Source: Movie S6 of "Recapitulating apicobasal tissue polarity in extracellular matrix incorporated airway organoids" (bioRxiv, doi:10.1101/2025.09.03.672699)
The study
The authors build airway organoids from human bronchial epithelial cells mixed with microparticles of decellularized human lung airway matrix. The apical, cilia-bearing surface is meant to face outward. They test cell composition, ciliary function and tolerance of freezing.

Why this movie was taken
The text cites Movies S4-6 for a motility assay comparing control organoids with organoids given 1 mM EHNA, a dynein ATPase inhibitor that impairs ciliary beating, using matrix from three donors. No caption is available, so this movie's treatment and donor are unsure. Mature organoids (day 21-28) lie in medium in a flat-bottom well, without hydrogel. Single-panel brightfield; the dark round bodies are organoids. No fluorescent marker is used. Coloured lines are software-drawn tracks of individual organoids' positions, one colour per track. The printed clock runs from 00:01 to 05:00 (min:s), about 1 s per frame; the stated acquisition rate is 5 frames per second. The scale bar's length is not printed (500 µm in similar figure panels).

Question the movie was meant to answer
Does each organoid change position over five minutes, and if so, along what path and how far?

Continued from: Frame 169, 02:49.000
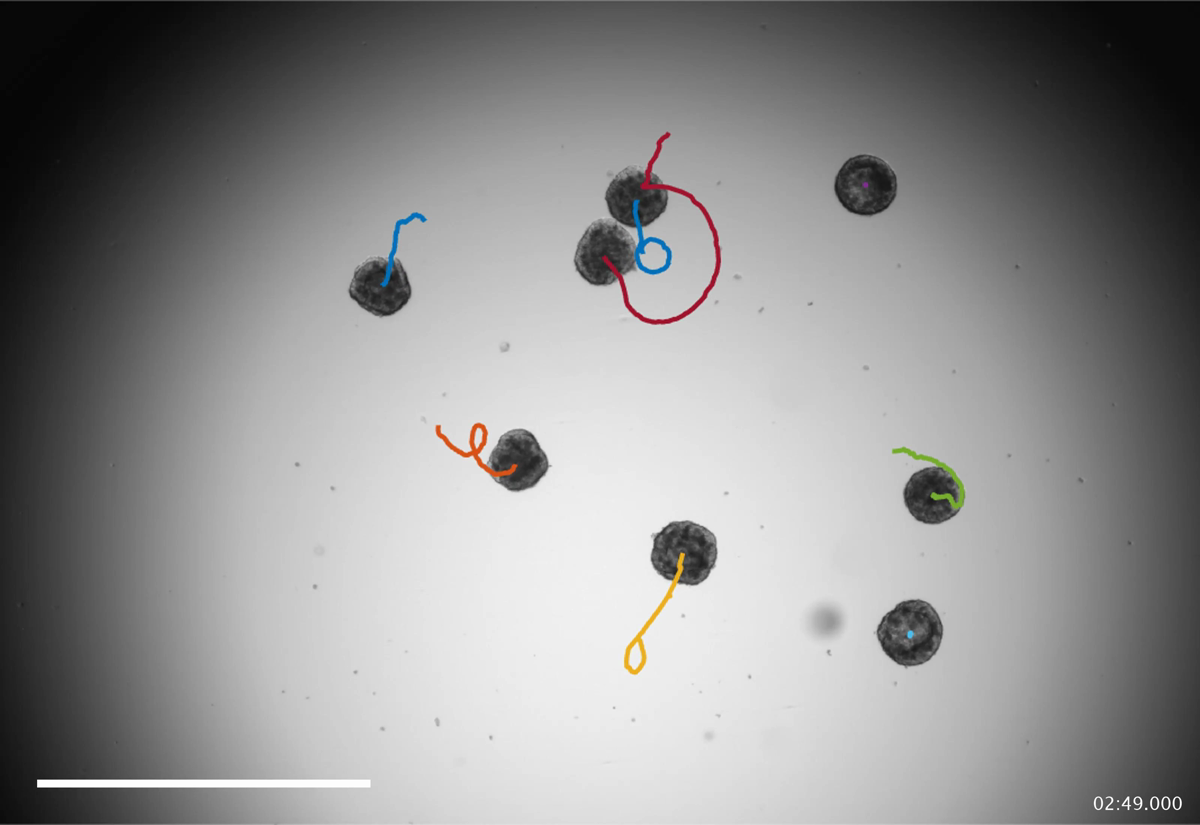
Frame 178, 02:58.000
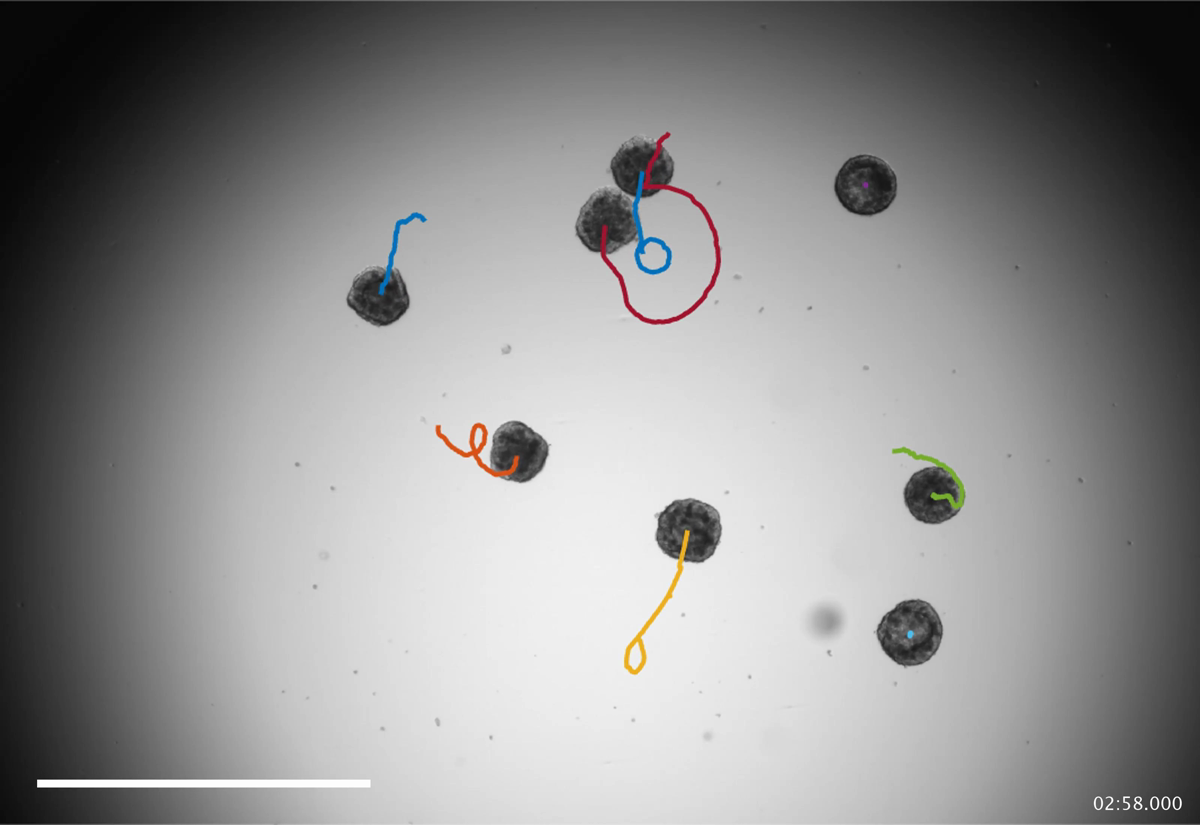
The doublet stops turning and swims straight, faster than before. Over nine seconds the ragged organoid rises about 49 µm and its neighbour about 45 µm, near 5 µm/s, with the line between centres and both bodies turning only about 5°. Speed has again risen as rotation fell, so the same cilia probably now push through the pair's centre of drag rather than around it. The earlier slowing therefore did not come from an oblique push by one partner. Flow or release from floor drag could also help.

The lower-middle organoid keeps swimming, at about 4 µm/s, close to its pre-stall speed and still steepening. Its body has pivoted slightly counterclockwise, the same sense as this steepening, as body-fixed thrust predicts. The left-middle one turns upward at 1.6 µm/s, again bending counterclockwise.

The upper-left organoid descends about 12 µm and slightly outward, whereas hazy particles drift down and the other way, the closer one by only a few micrometres. That weakens the case for passive carriage, so its own cilia may contribute. The right-middle and parked organoids stay still.

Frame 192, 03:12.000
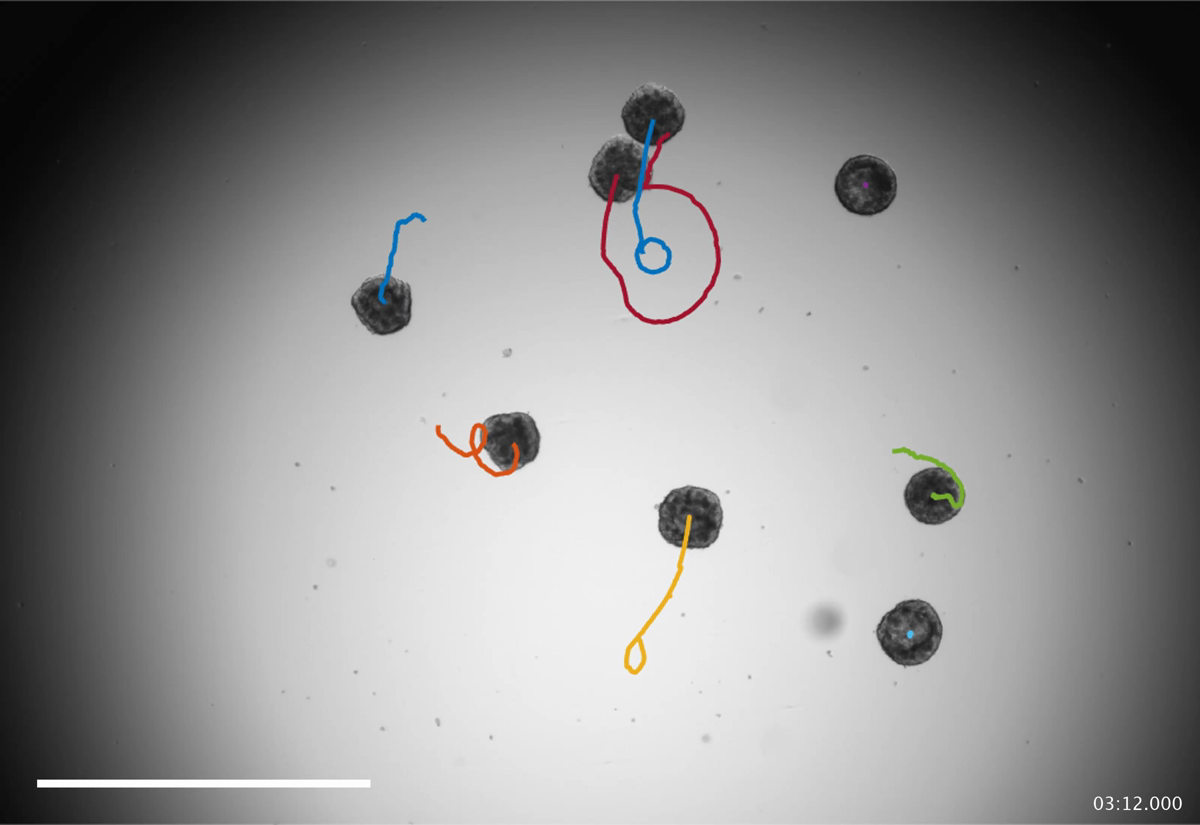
The ragged organoid and its neighbour advance as a doublet that has stopped rotating, about 83 and 81 µm in 14 seconds, a steady 6 µm/s. Neither body nor the line between them turns measurably. The coupling itself is not new: the same faces have stayed opposed since the pair began turning together. What has changed is the balance of ciliary forces, which now gives almost pure thrust. The pair's heading relative to its own axis is close to that of its brief straight run near 02:30, as expected if thrust is fixed in the two epithelia.

The lower-middle organoid swims about 18 µm in seven seconds, then almost stops: a third stall, again favouring intermittent tilting or sticking. The left-middle one advances about 21 µm and swings from upward to up-left, beginning another counterclockwise loop as its outline turns.

The upper-left organoid descends about 14 µm, now bending inward and turning clockwise by about 18°, while the nearest hazy particle moves far less; its own cilia probably contribute. The right-middle and parked organoids stay still.

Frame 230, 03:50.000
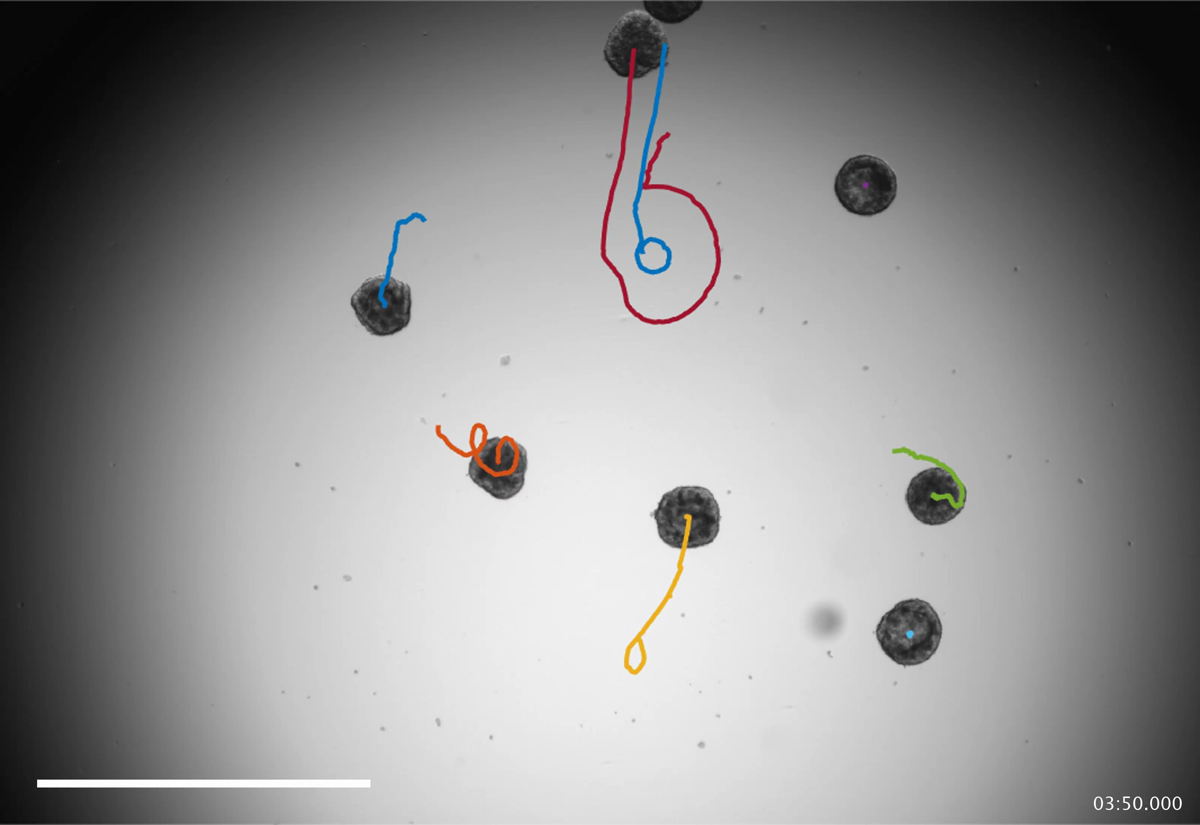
The ragged organoid and its neighbour rise as a fixed doublet, nearly straight and in parallel, for about 185 µm in 38 seconds, near 5 µm/s, with no measurable turning of either body. Their contact has now held through both a long turn and a straight swim, which makes adhesion between the epithelia, by mucus, tangled cilia or cell contacts, more likely than a chance balance of thrusts through a fluid gap. The neighbour is leaving the field, so its path will be cut short.

The left-middle organoid closes a second counterclockwise loop, turning from up-left to descent at roughly 1.5–2 µm/s. This repetition supports thrust fixed in a steadily rotating body; the loops are also displaced in one direction, so some net travel builds up.

The upper-left organoid has stopped, yet a nearby hazy particle still drifts about 13 µm, so flow alone does not set its movement. The lower-middle one stays stalled throughout, but it still pivots slowly counterclockwise and its outline trembles, which suggests active cilia on a held or badly aimed body. The right-middle and parked organoids remain still.

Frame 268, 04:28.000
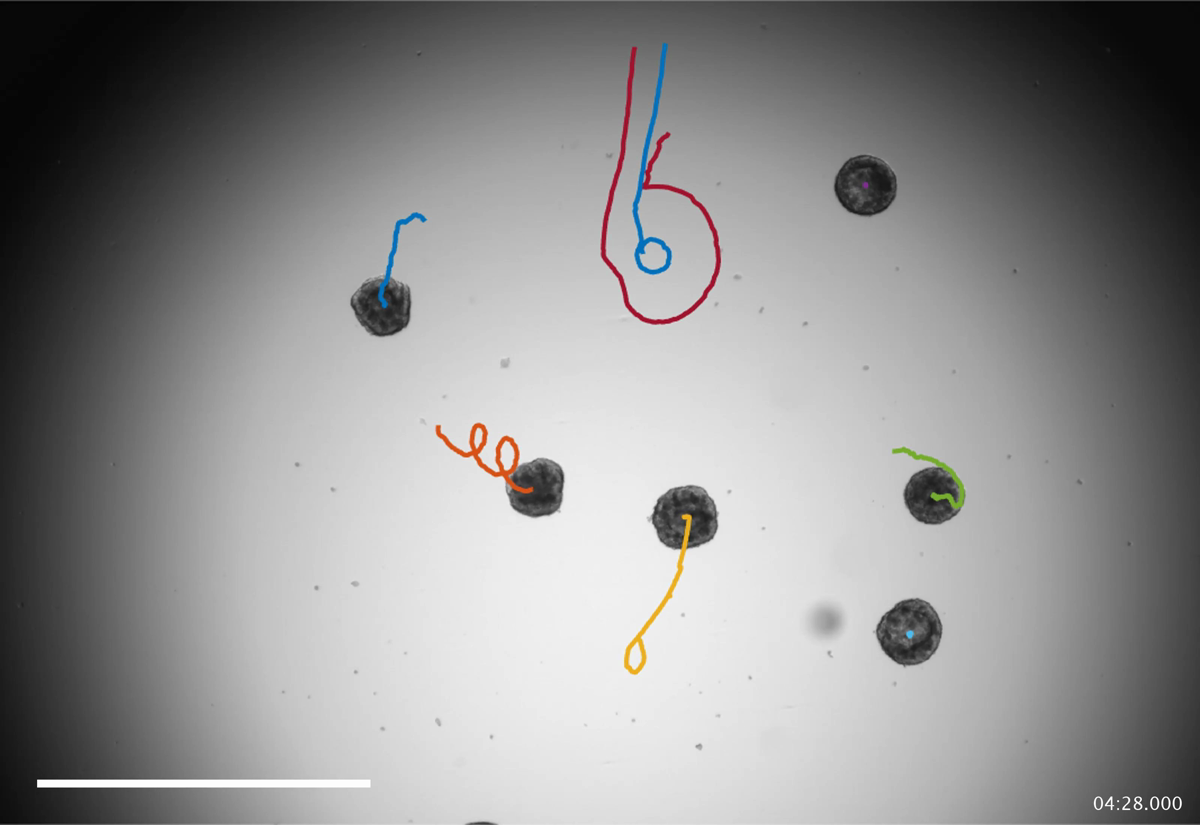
The left-middle organoid leaves its second loop and swings from descent to rightward, travelling about 65–70 µm in 38 seconds while slowing from roughly 2.5 to 1.3 µm/s, its lobed outline still turning counterclockwise. Successive loops are displaced the same way, leaving it about 170 µm from its start. Body-fixed thrust rotating in one plane should trace a closed circle, so a tilted spin axis, which stretches the circle into a helix, or uneven drag on the floor probably adds the drift.

The ragged organoid follows its neighbour out of the field at about 4 µm/s, so whether the doublet later separates cannot be judged. An organoid edges in at the bottom; it may be the lower-left one returning, but too little of it shows to tell.

The lower-middle organoid has now stalled for over a minute, comparable to the pause it recovered from. Its outline still trembles and its body has pivoted about 20° since the stall began, so its cilia probably still produce torque. The upper-left, right-middle and parked organoids stay put.

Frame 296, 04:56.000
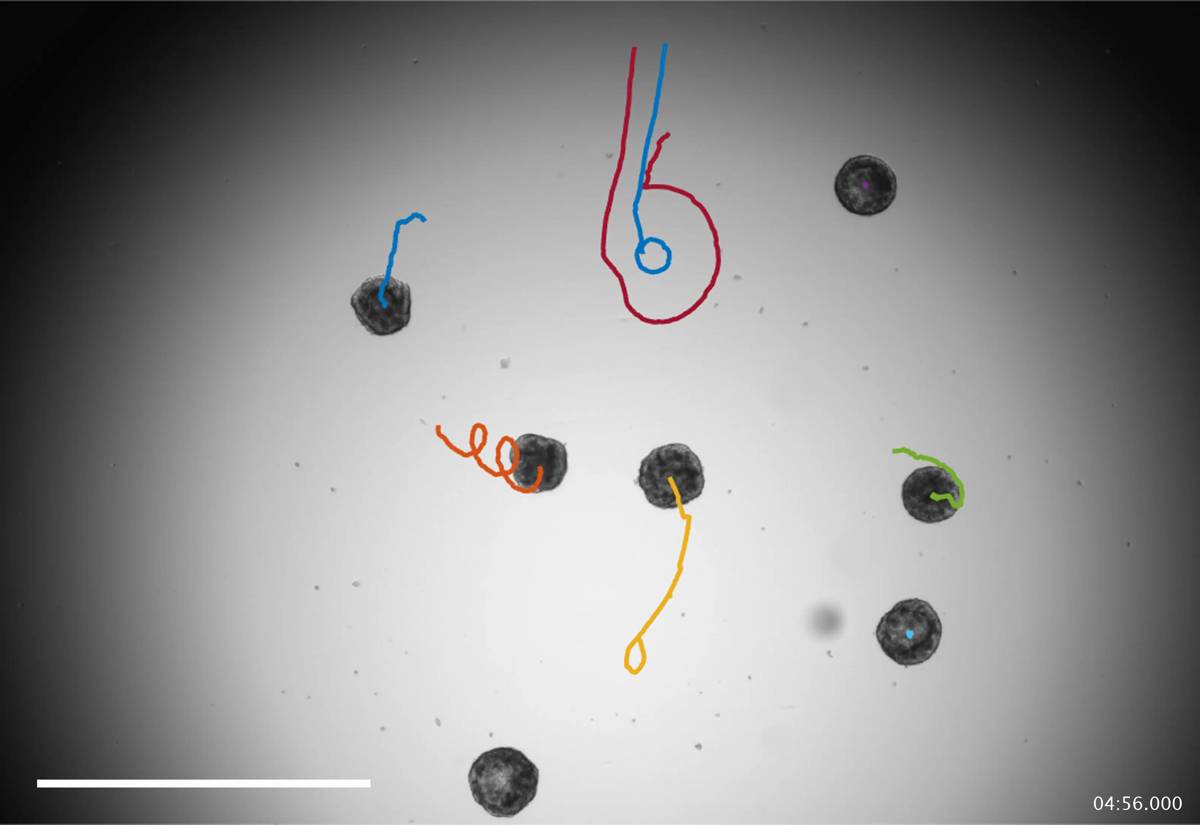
The lower-middle organoid swims again after its stall of over a minute, confirming that its ciliary drive had not been permanently lost. It moves at about 4 µm/s for five seconds, creeps for about ten, then resumes at 3.5–4 µm/s. Its heading now veers left of its earlier climb by about 30°, and its body pivoted roughly 20° the same way while it was held, so thrust fixed in the epithelium was re-aimed before release. Return to nearly the same pace, with trembling throughout the stall, fits sticking or tilting against the well better than paused beating.

The left-middle organoid swings from rightward to upward at about 1.3 µm/s, still turning counterclockwise and starting a third loop. The organoid entering from below climbs at roughly 5 µm/s after a slow start. Its size and its pattern of dark patches match the lower-left organoid, so that one has very probably swum back into view.

The upper-left, right-middle and parked organoids barely move. Near the end, net travel among tracked organoids still in view thus ranges from almost none to about 240 µm. This spread argues against uniform, complete dynein block, but cannot establish whether EHNA is present.

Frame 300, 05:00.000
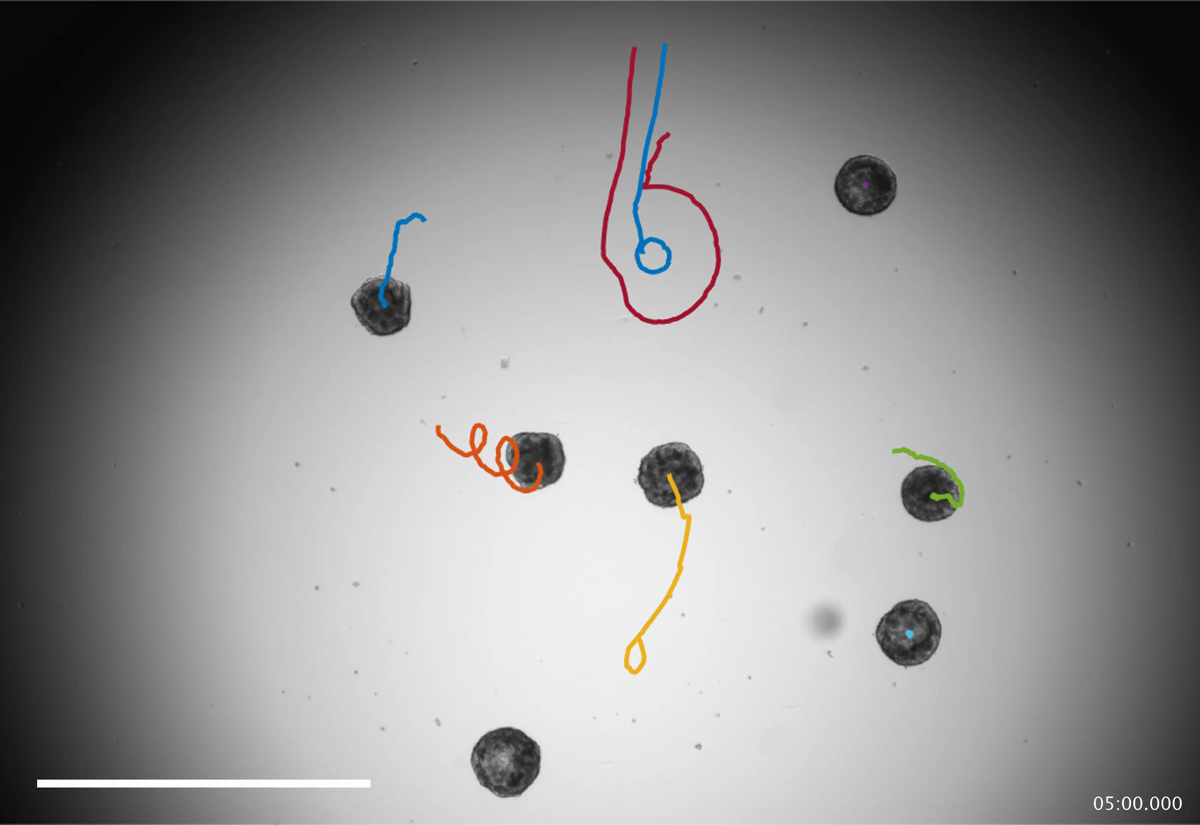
Ciliary drive persists to the end of the recording. The returning lower-left organoid speeds up to about 7–8 µm/s, covering roughly 30 µm in four seconds, which matches its pace as it left. Its mottling is turned about 180° from the first frame, and it now swims up where it first swam down, so its heading still follows its body. This is the clearest sign here that thrust is fixed in the ciliated epithelium.

The lower-middle organoid creeps about 4 µm in two seconds, then halts again. Such abrupt stopping still fits thrust tilted into the floor or local sticking better than gradual loss of beating. The left-middle one advances about 6 µm and bends up-left, continuing its third counterclockwise loop as body-fixed thrust predicts.

The upper-left, right-middle and parked organoids barely move. Among tracked organoids still visible, net displacement ends near 245 µm for the lower-middle, 160 for the left-middle, 140 for the upper-left, 90 for the right-middle and almost none for the parked pair. Looping makes net distance understate ciliary work, and without a matched control the treatment remains unknown.

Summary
Airway organoids are intended to carry multiciliated cells on their outer surface, where dynein-driven beating would push medium and move the ball. Cilia were not resolved here, so this drive is inferred from motion. From 00:08 the organoids took different paths past mostly stationary specks, favouring self-propulsion, although local flow may have helped the upper-left one drift. Body rotation and heading usually turned together. The left-middle organoid rotated counterclockwise and closed loops near 02:06 and 03:50. The lower-left one swam at about 8 µm/s, then slowed and spun through almost a full turn (about 00:20–01:50), regained its first heading and pace, left after 02:06, and very probably re-entered from below late on, its body and heading both reversed. The lower-middle one looped by 00:43, then stalled and restarted repeatedly. The ragged organoid met its neighbour by 00:28–00:34; from about 00:43 they turned clockwise as one rigid doublet through some 230° until about 02:50, then swam straight out of view by 04:28. The right-middle organoid stopped travelling and spinning near 01:40. The upper-right and lower-right ones stayed parked throughout.

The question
The movie answers partly. Seven of nine organoids clearly moved and two did not (compare 00:01 with 05:00). If the bar is 500 µm, net displacement at 05:00 was about 245 µm for the lower-middle (loop, then a bent climb), 160 for the left-middle (repeated loops), 140 for the upper-left (curved descent) and 90 for the right-middle (hooked path). By the end of their tracks, the ragged organoid had travelled roughly 800–850 µm for 140 µm net, and its neighbour roughly 470–500 µm for 320 µm net. Both tracks and the untracked lower-left path are cut by the field edge. In Movie S3 of the same paper most organoids circle at 4–12 µm/s on average, against 0–3 µm/s here, but culture and donor may differ, so treatment cannot be inferred without a matched control.

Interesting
1. The ragged organoid did not orbit its neighbour: both bodies and the line between them turned by the same angle, and the same faces stayed opposed. The coupling is clear; mucus, tangled cilia or cell contacts are candidate causes. Mucin and junction staining of such pairs, gentle separation and EHNA washout could distinguish these.

2. Slow travel often went with spinning and fast travel with little spin, in the lower-left organoid and in the doublet. A tilt that exchanges torque for thrust may explain this. In related human airway spheroids, circling bodies mostly carry polarized cilia and straight swimmers non-polarized ones [PMC10811512]. I am fairly confident of body-fixed steering, less of the layout. Live cilia imaging, then acetylated-tubulin and basal-body staining of the same organoid, would map coverage and alignment.

3. The organoids that stayed put are not alike. The lower-right, the halted right-middle and the stalled lower-middle ones all tremble at the rim from second to second, which suggests continuing beating on a held or balanced body. The upper-right one hardly does, so it may lack outward beating cilia or be firmly stuck; confidence is moderate. High-speed imaging, polarity staining and a non-adhesive well would test this.

